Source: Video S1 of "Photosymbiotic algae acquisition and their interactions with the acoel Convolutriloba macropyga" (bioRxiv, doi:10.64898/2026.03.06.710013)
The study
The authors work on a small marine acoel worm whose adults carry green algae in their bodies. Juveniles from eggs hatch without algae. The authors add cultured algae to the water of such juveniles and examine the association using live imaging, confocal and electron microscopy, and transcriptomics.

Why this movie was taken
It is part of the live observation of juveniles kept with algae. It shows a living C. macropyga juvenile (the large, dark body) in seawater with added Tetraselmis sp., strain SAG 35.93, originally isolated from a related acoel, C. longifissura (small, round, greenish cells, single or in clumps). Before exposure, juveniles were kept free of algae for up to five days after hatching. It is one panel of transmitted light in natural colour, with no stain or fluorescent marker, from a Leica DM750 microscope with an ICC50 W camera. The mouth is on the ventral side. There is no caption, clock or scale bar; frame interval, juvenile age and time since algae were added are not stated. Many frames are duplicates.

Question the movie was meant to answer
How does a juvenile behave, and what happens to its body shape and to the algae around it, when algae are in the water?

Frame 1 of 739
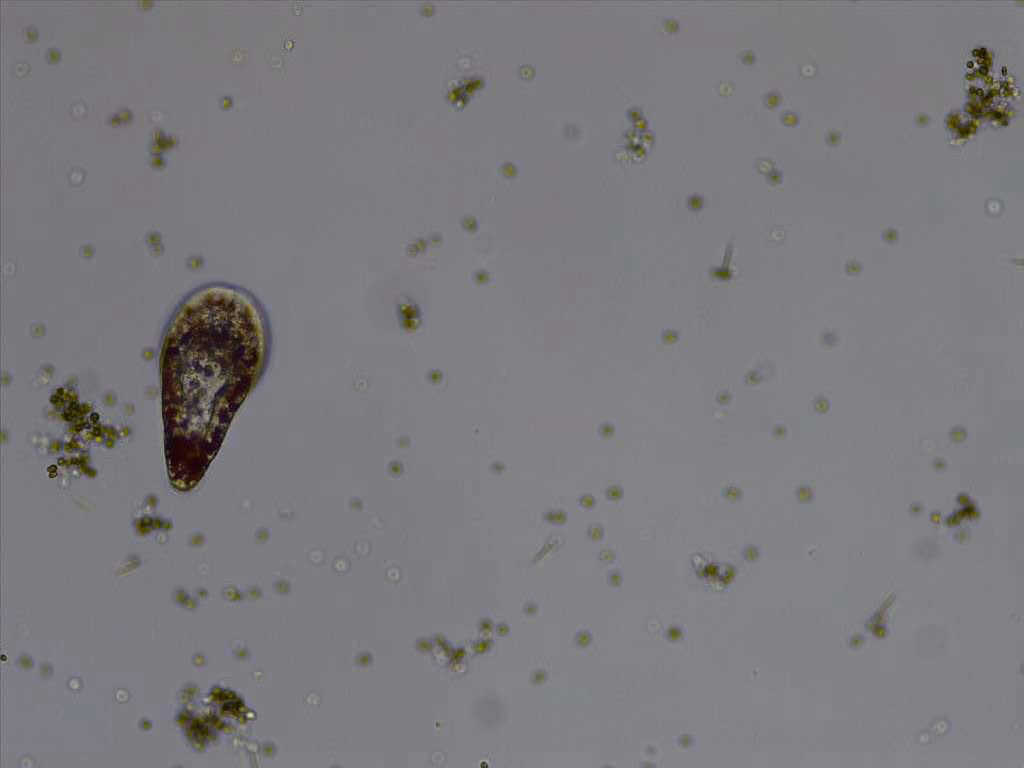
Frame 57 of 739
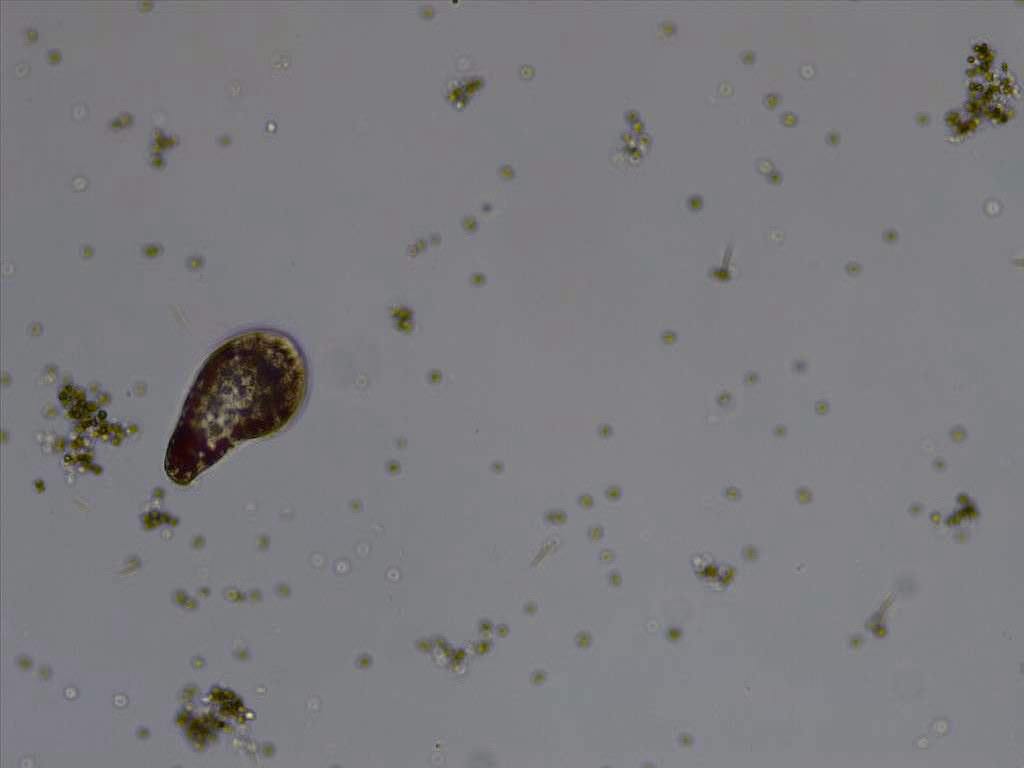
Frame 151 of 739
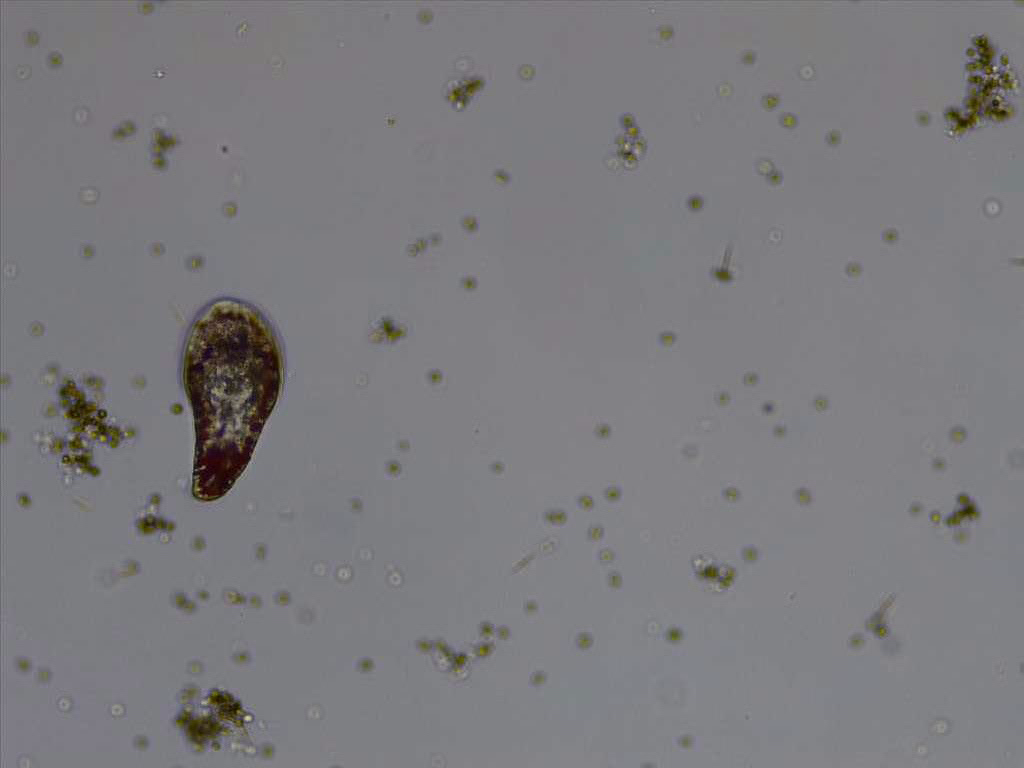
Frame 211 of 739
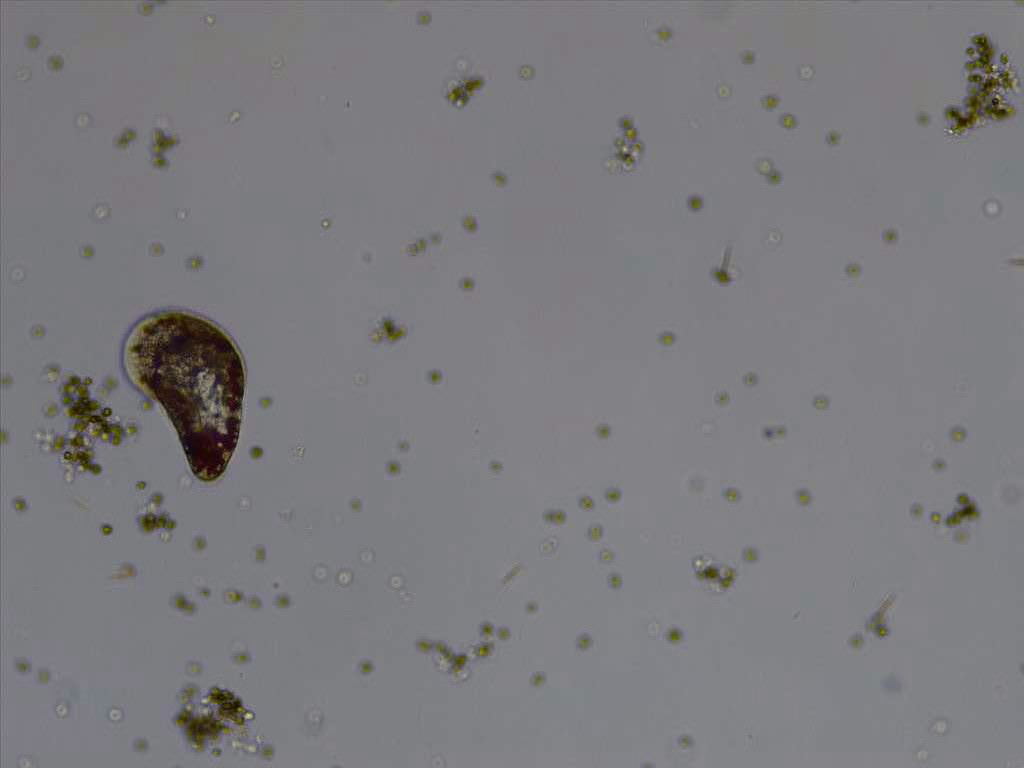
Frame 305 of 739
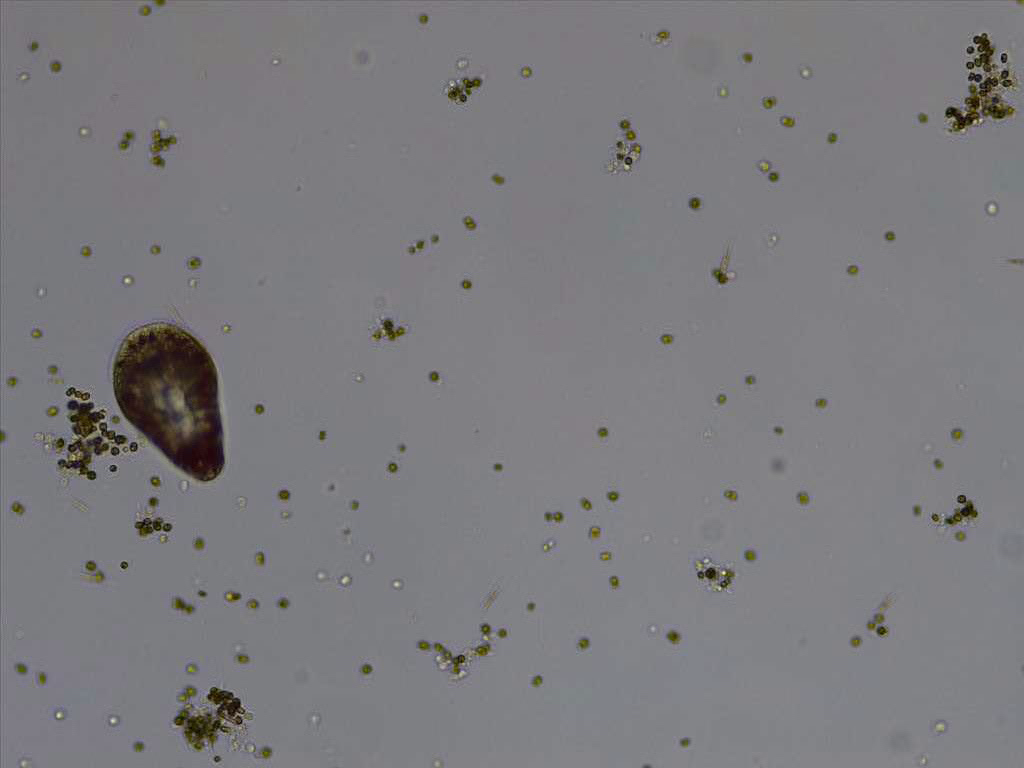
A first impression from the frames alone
Flattened, two-cornered front precedes a one-time pull of a nearby clump toward the worm. Seen: the broad end spreads into a thin front with two corners and a shallow dip at 43. The small clump ahead is stationary up to 43, shifts roughly one to two cell widths toward the worm between 43 and 85, then stops. The notes treated the posture and inflow separately and did not record this timing. Inference: spreading and rounding up may briefly increase intake of water, by suction or by presenting more cilia, as in a capture movement. It is a single event and the worm was also swinging, so displaced water could explain it.

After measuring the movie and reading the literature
Algal clump slips after worm's front collapses
A young acoel worm spread its front end and then suddenly drew it back, and only then did a small resting clump of algae ahead of it tip over and slip about two cell widths toward the worm; it was seen once, and a water current already running toward the worm may explain it.

A single juvenile, in a single movie, spread its broad end and later a small algal clump ahead of it shifted toward it once. Both are real, but the order was misread. What caused the shift cannot be settled: cilia and the clump's hold on the bottom are not visible, and there is one event.

The front widened from about 74 to 96 px by frames 43-49, with a shallow notch. The clump moved only 1.5 px as the front extended, while a speck passed beside it, and lay flat through the widest stage. At 51-61 the worm dropped the posture: area fell 21%, length fell from 214 to 179 px, and the gap to the clump grew from 86 to 107 px. The clump started at 53-55, tipped over and slipped 21.8 px, under two cell widths, stopping near 77. Settled neighbours ahead stayed still.

Does spreading raise inflow? The evidence is against it but thin. Two free specks during the spread ran at about 6 px/frame at 85-92 px; three at similar distances outside the full spread ran at about 4-7.5. Because those tracks were chosen for heading inward, I repeated the test without that choice: ahead of the worm 22 of 23 tracks approached, or 11 of 12 among the faster ones outside stage shake. At the sides 14 of 28 approached, and at the rear 31 of 97. So a current toward the front is seen with and without the spread, though tracers are sparse and none independent of the clump passed the front during the slip itself.

Does the collapse suck the clump in? Partly possible. It moved 9.5 px during contraction but 13.3 px afterwards, while the body re-extended. Among 7 contractions, only 2 moved the clump more than 1 px: this one and a slower one at 417-437 (1.7 px, clump nearer). The other 5 gave under 0.4 px, mostly weaker or farther. My preferred account, a loosely held clump released as the front collapsed and carried by an existing current, is inference; suction remains the main rival, and smaller steps of other objects mean chance is not excluded.

None of the 3 other movies offers a matching situation.

The preprint already names inflow, 'likely due to cilia movement', and an anterior funnel for this movie. Figs 1, 2 and 6 show neither flow nor timing. The pilidium larva paper describes ciliary current plus body deformation in full. What is left as new is the order of one event, a minor detail.

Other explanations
(a) Suction by withdrawal of the front (about 24% as main cause). For: onset matches the fastest clean contraction (-19% area in 8 frames), 9.5 px moved while the front receded, and the second strongest (417-437, -17%, slower) also gave a small 1.7 px step, above the 0.3 px scatter. Against: 13.3 px came during re-extension, when suction should have ended (inference: little inertia at this scale); 5 of 7 contractions (-6 to -11%, most with a larger gap or slower) gave under 0.4 px; at 417-437 the clump was nearer (66-86 px) yet moved little, though it may have been better stuck by then.
(b) Spreading boosts inflow, the first reader's idea (about 6%). Against: clump flat at maximum spread (37-53), tracer speeds not raised in the 2 tracks available. For: small 1.5 px and 1.3 px shifts during extensions at 25-47 and 391-417; an effect too small to see with 2 tracers is not excluded.
(c) Mucus or thread (about 4%): none seen, not excluded.
(d) Chance slip (about 5%): smaller steps of other objects occur. The authors say the algae are always non-swimming.
(e) Drift or stage shake (about 1%): neighbours still; stage shake exists only at about 477-503.

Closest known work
Nearest: the source preprint (opened), same movie, inflow and funnel both named; left as new is only the order in one event (spread, collapse, clump slip) and the count of frontal approach. PMC3751302, How the pilidium larva feeds (opened): ciliary current plus muscular body deformation redirects or sucks in water and cells; same general idea, but a different animal, with proven captures and high-speed video. PMC13650328 (opened) and PMC12849515 (opened): same species, nothing on this behaviour at the words searched. Shannon & Achatz 2007 and Bartolomaeus & Balzer 1997, cited for the adult funnel, were not opened and may describe more.

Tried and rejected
Drift: excluded by still neighbours. Phase correlation showed a slow vertical trend not seen in tracked cells, so tracked cells were used; it did reveal stage shake at 477-503. Body-area values at about 239-310 come from the worm mask merging with the left clump and were not used. My first tracer comparison used only tracks already heading to the front, which is biased; a check repeats it without that choice. Pooled radial speeds in all directions were mostly outward in 121-239 and 311-400, which reflects the sides and rear and limits the claim to the front. Per-frame clump speed alternates high and low, probably uneven frame timing from duplicates, so only multi-frame changes are used.

